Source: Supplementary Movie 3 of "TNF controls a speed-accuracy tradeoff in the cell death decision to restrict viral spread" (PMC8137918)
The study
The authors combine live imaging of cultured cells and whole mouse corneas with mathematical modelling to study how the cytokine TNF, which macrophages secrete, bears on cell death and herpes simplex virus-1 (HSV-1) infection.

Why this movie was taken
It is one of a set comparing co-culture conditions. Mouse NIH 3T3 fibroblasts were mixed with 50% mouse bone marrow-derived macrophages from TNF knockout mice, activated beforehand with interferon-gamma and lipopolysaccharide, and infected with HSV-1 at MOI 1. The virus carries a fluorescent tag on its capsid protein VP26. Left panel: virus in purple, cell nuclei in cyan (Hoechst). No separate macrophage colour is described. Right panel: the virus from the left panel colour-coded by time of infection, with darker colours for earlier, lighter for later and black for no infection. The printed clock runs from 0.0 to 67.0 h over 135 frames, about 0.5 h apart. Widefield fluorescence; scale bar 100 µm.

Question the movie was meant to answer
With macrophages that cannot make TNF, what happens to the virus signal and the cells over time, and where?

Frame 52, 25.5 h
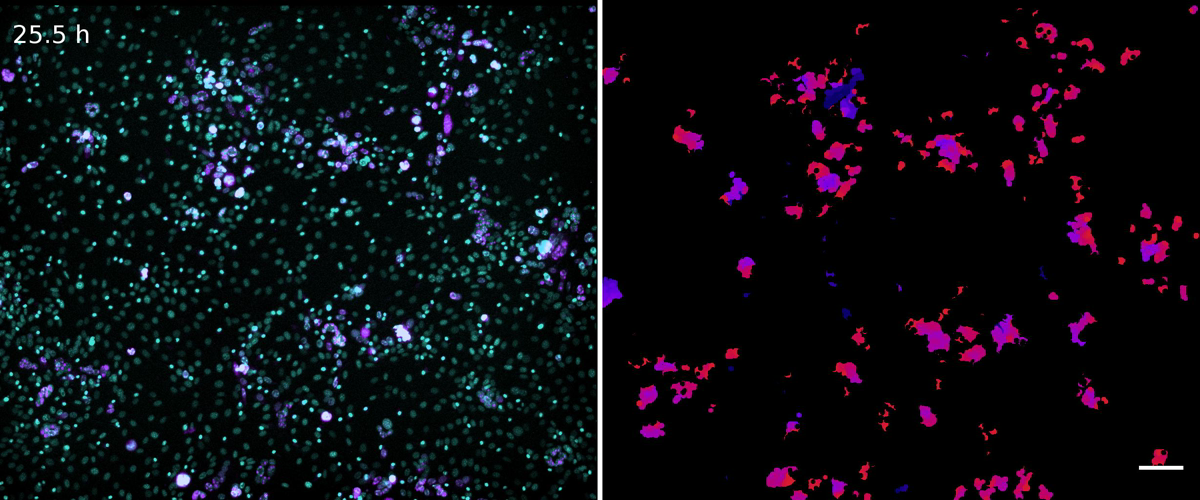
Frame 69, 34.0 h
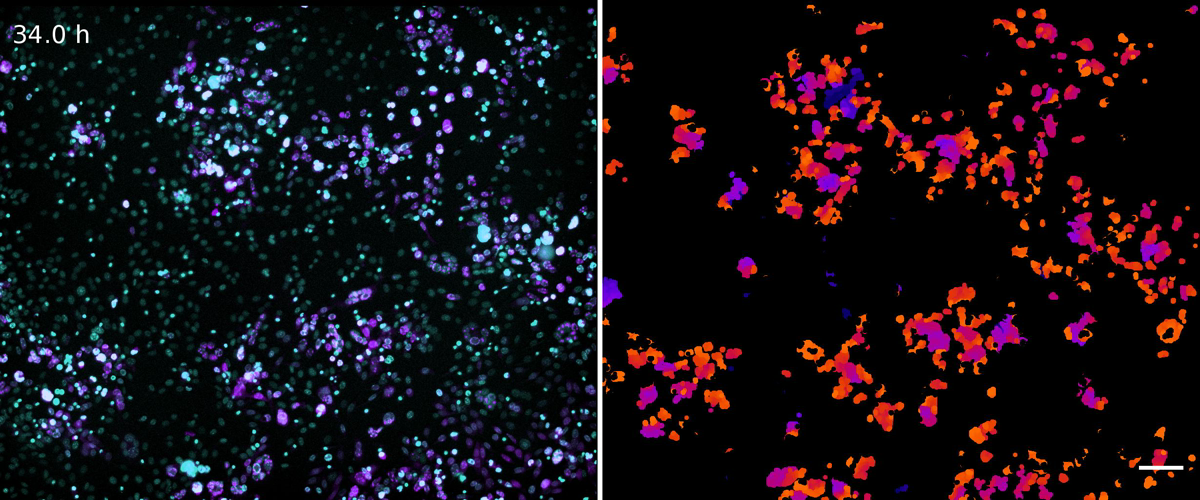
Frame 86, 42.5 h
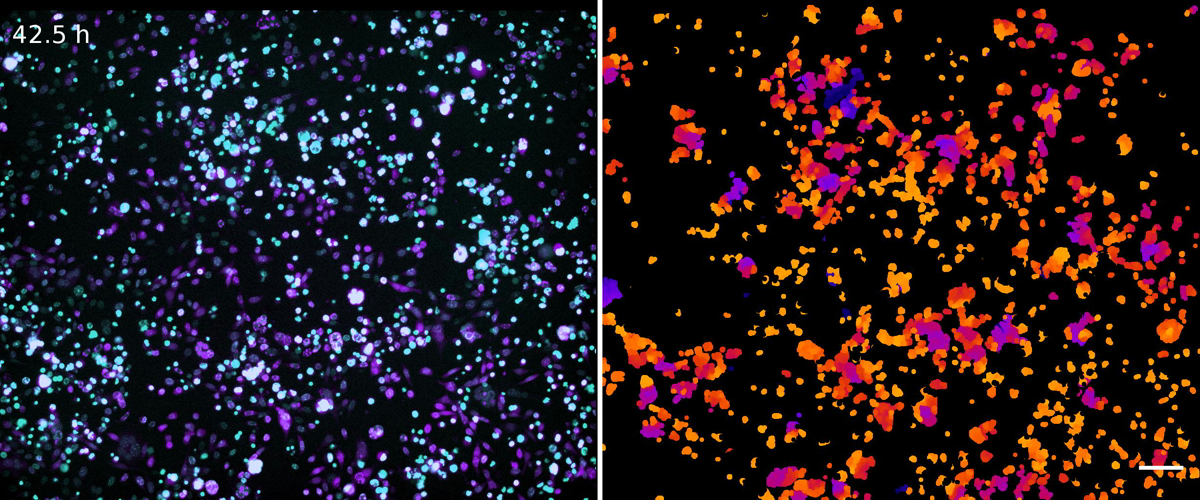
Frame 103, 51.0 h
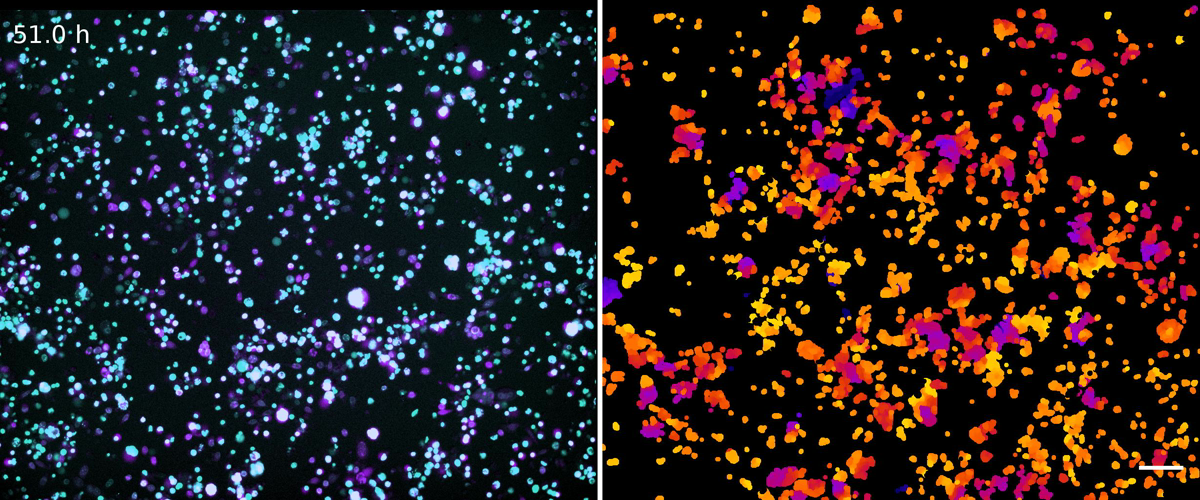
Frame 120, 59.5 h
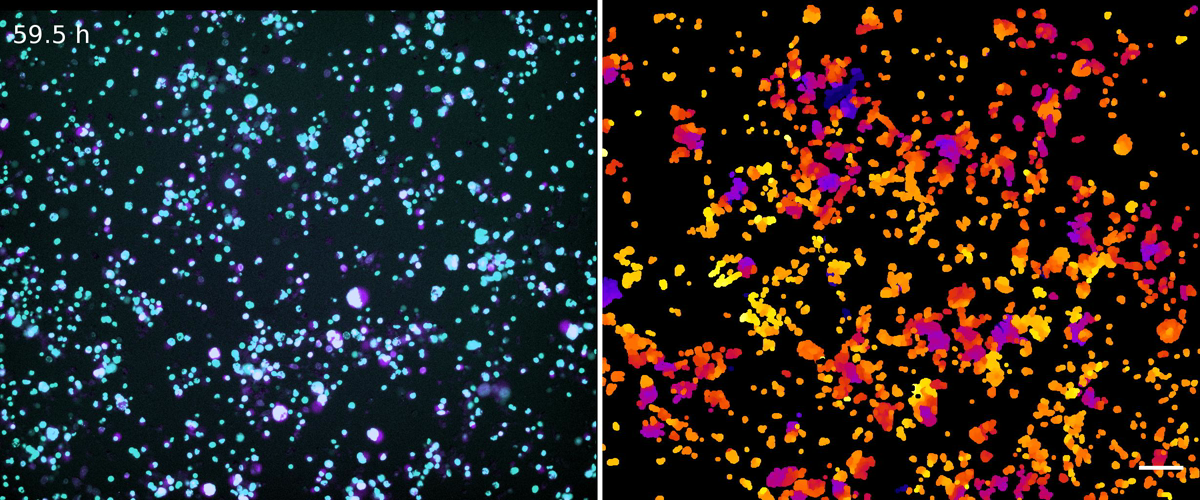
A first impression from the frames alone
Late-infected cells collapse together and sooner after VP26 onset than early foci. Seen: some early producers keep VP26 for about a day. The lone round cell left of centre is positive from about 8.5 h until about 34.5 h. Cells that turn positive around 37-42 h shrink and round across the field, fastest after about 47 h, and are mostly compact by 51 h, roughly 8-12 h after VP26 appears. Known: an asynchronous lytic infection with a fixed infected-cell lifetime should give asynchronous deaths. Inference: a shared factor may shorten survival late in the culture, such as higher virus dose per cell, nitric oxide or other products of activated TNF-null macrophages, contents of lysed cells, or exhausted medium. Near-synchronous infection of the last wave could explain the synchrony, but not obviously the shorter interval.

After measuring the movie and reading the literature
Infected fibroblasts die sooner when macrophages are present
In one field per condition, fibroblasts infected late with herpes virus collapsed about 9 hours after the virus label appeared when TNF-lacking macrophages were present (120 cells), but after about 20 hours in the movie without macrophages (119 cells); the cause is untested.

What decides this claim, replicate fields with matched fibroblast density, cannot be tested with these movies: there is one field per condition.

Late in this movie many infected fibroblasts round up within a few hours of each other. That is real. Nuclei carrying the VP26 label but not yet condensed peak at about 40 h and halve in 7-8 h.

That late cells die sooner than early ones is only partly supported. Isolated nuclei with onset at 34-42 h have a median of 9.0 h to chromatin condensation (90 collapses in 120 cells), against 13.5 h for onset at 12-30 h (55 in 91). Against it, the 30-34 h cells show no shortening, the very earliest cells by a looser definition also have a 9.0 h median, and counting lost tracks as deaths leaves 9.0 against 7.0 h. The day-long early survivor is a misreading: a small multinucleate cluster that rounded 8-10 h after its label appeared and then sat compact until about 34 h.

The stronger contrast is between cultures. Without macrophages the late wave is as large, but living infected cells take 14.5-19.5 h to halve and the median is 19.5 h (70 collapses in 119 cells). With naive macrophages it is 14 h (76 in 119). Shortening with later onset appears in neither. The authors assign faster death to TNF, measured in fibroblasts alone; here it is fast although the macrophages cannot make TNF, and the virus still spreads.

Culture time adds something: long-infected cells die faster after about 42 h than before, but early counts are small, the rise also occurs more weakly without macrophages, and freshly labelled cells show none. Late cells gain VP26 no faster, so a larger virus dose is unlikely.

The main technical danger is mistaking a bright macrophage nucleus for a dying fibroblast, which happens often in uninfected tracks. Counting only events with no bright neighbour leaves 56% alive at 10 h with TNF-null macrophages and 87% with none. Counts that need no tracking agree.

Cause is untested. A macrophage-like neighbour at onset did not predict faster collapse, TNF was not measured, and there is no viability dye.

The paper partly covers this: it defines the interval, and its review file notes that late-infected cells differ. I found no interval by onset time or with macrophages; the supplementary figures were not available. Useful next steps are replicate wells with a viability dye, and medium from TNF-null macrophages on infected fibroblasts, with nitric oxide synthase or interferon-receptor blockade.

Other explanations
1. Near-synchronous infection plus a fixed lifetime (about 15% as the whole story). For: most onsets are at 30-42 h, which explains much of the synchrony; hazard at age 1-4 h does not rise with culture time. Against: the macrophage-free movie has a similar wave but a slow fall.

2. Tracking swaps and early syncytia (about 15%). They could account for much of the late-vs-early difference: swaps are common, early tracks include multinucleate clusters, and loss-as-death shrinks it to 9.0 vs 7.0 h. Less able to explain the contrast between movies: no-tracking counts agree, and isolated events keep S(10 h) at 0.56 vs 0.87.

3. Higher virus dose in the late wave (about 5%). Against: VP26 2 h after onset is 82 late vs 95 early. VP26 brightness is only a proxy.

4. Exhausted medium or lysis products alone (about 10%). For: old infected cells die in all three spreading cultures at 46-58 h. Against: no shortening without macrophages; uninfected fibroblast-like nuclei beside wild-type macrophages number 1,252 at 44 h and 966 at 67 h, though that is itself a 23% fall.

5. General toxicity of activated macrophages, or an unmatched difference between wells (about 5%). Weakened by the wild-type movie and by the smaller effect of naive macrophages; toxicity restricted to infected cells is not excluded.

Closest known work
Nearest opened: PMC8137918 (source). Same: VP26 onset-to-death interval as the variable, macrophages as source of a death-speeding factor. Differs: the speed-up is assigned to TNF; no interval for TNF-null or naive co-culture or by onset time. Left as new: shorter interval in macrophage co-cultures without macrophage TNF, in one field each.

PMC1215526 (review, opened, searched passages only). Same: macrophages act on HSV outside themselves, nitric oxide taking part. Differs: virus inhibition, no single-cell death timing in the passages seen.

Search entries only, not opened: PMC7693317 (TNF and myeloid/non-myeloid crosstalk in cytomegalovirus apoptosis); PMC6062522 and PMC9103380 (ZBP1-mediated death in HSV-1-infected mouse cells); PMC13715744 (TNF-dependent killing of infected cells by c-FLIP loss).

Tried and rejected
First tracker timed out; first completed linker penalised sudden brightening and would lose deaths (25), so relinked (26). Loose event definition dropped after the uninfected-cell test showed many swaps (27). Wild-type movie intervals (median about 1 h) not used: few cells, swaps dominate. Macrophage-like neighbour at onset: no consistent link (main 13.5 h with vs 10.5 h without; naive 11.0 vs 13.0 h). Clustered late cells too few: main onset 34-38 h, n=13, median 5.0 h, against the reader's idea that clusters last longest (28). Naive hazard shows no steady rise with culture time at age 4-8 h: 0.117/h at 32-38 h, 0.035/h at 38-42 h (29).

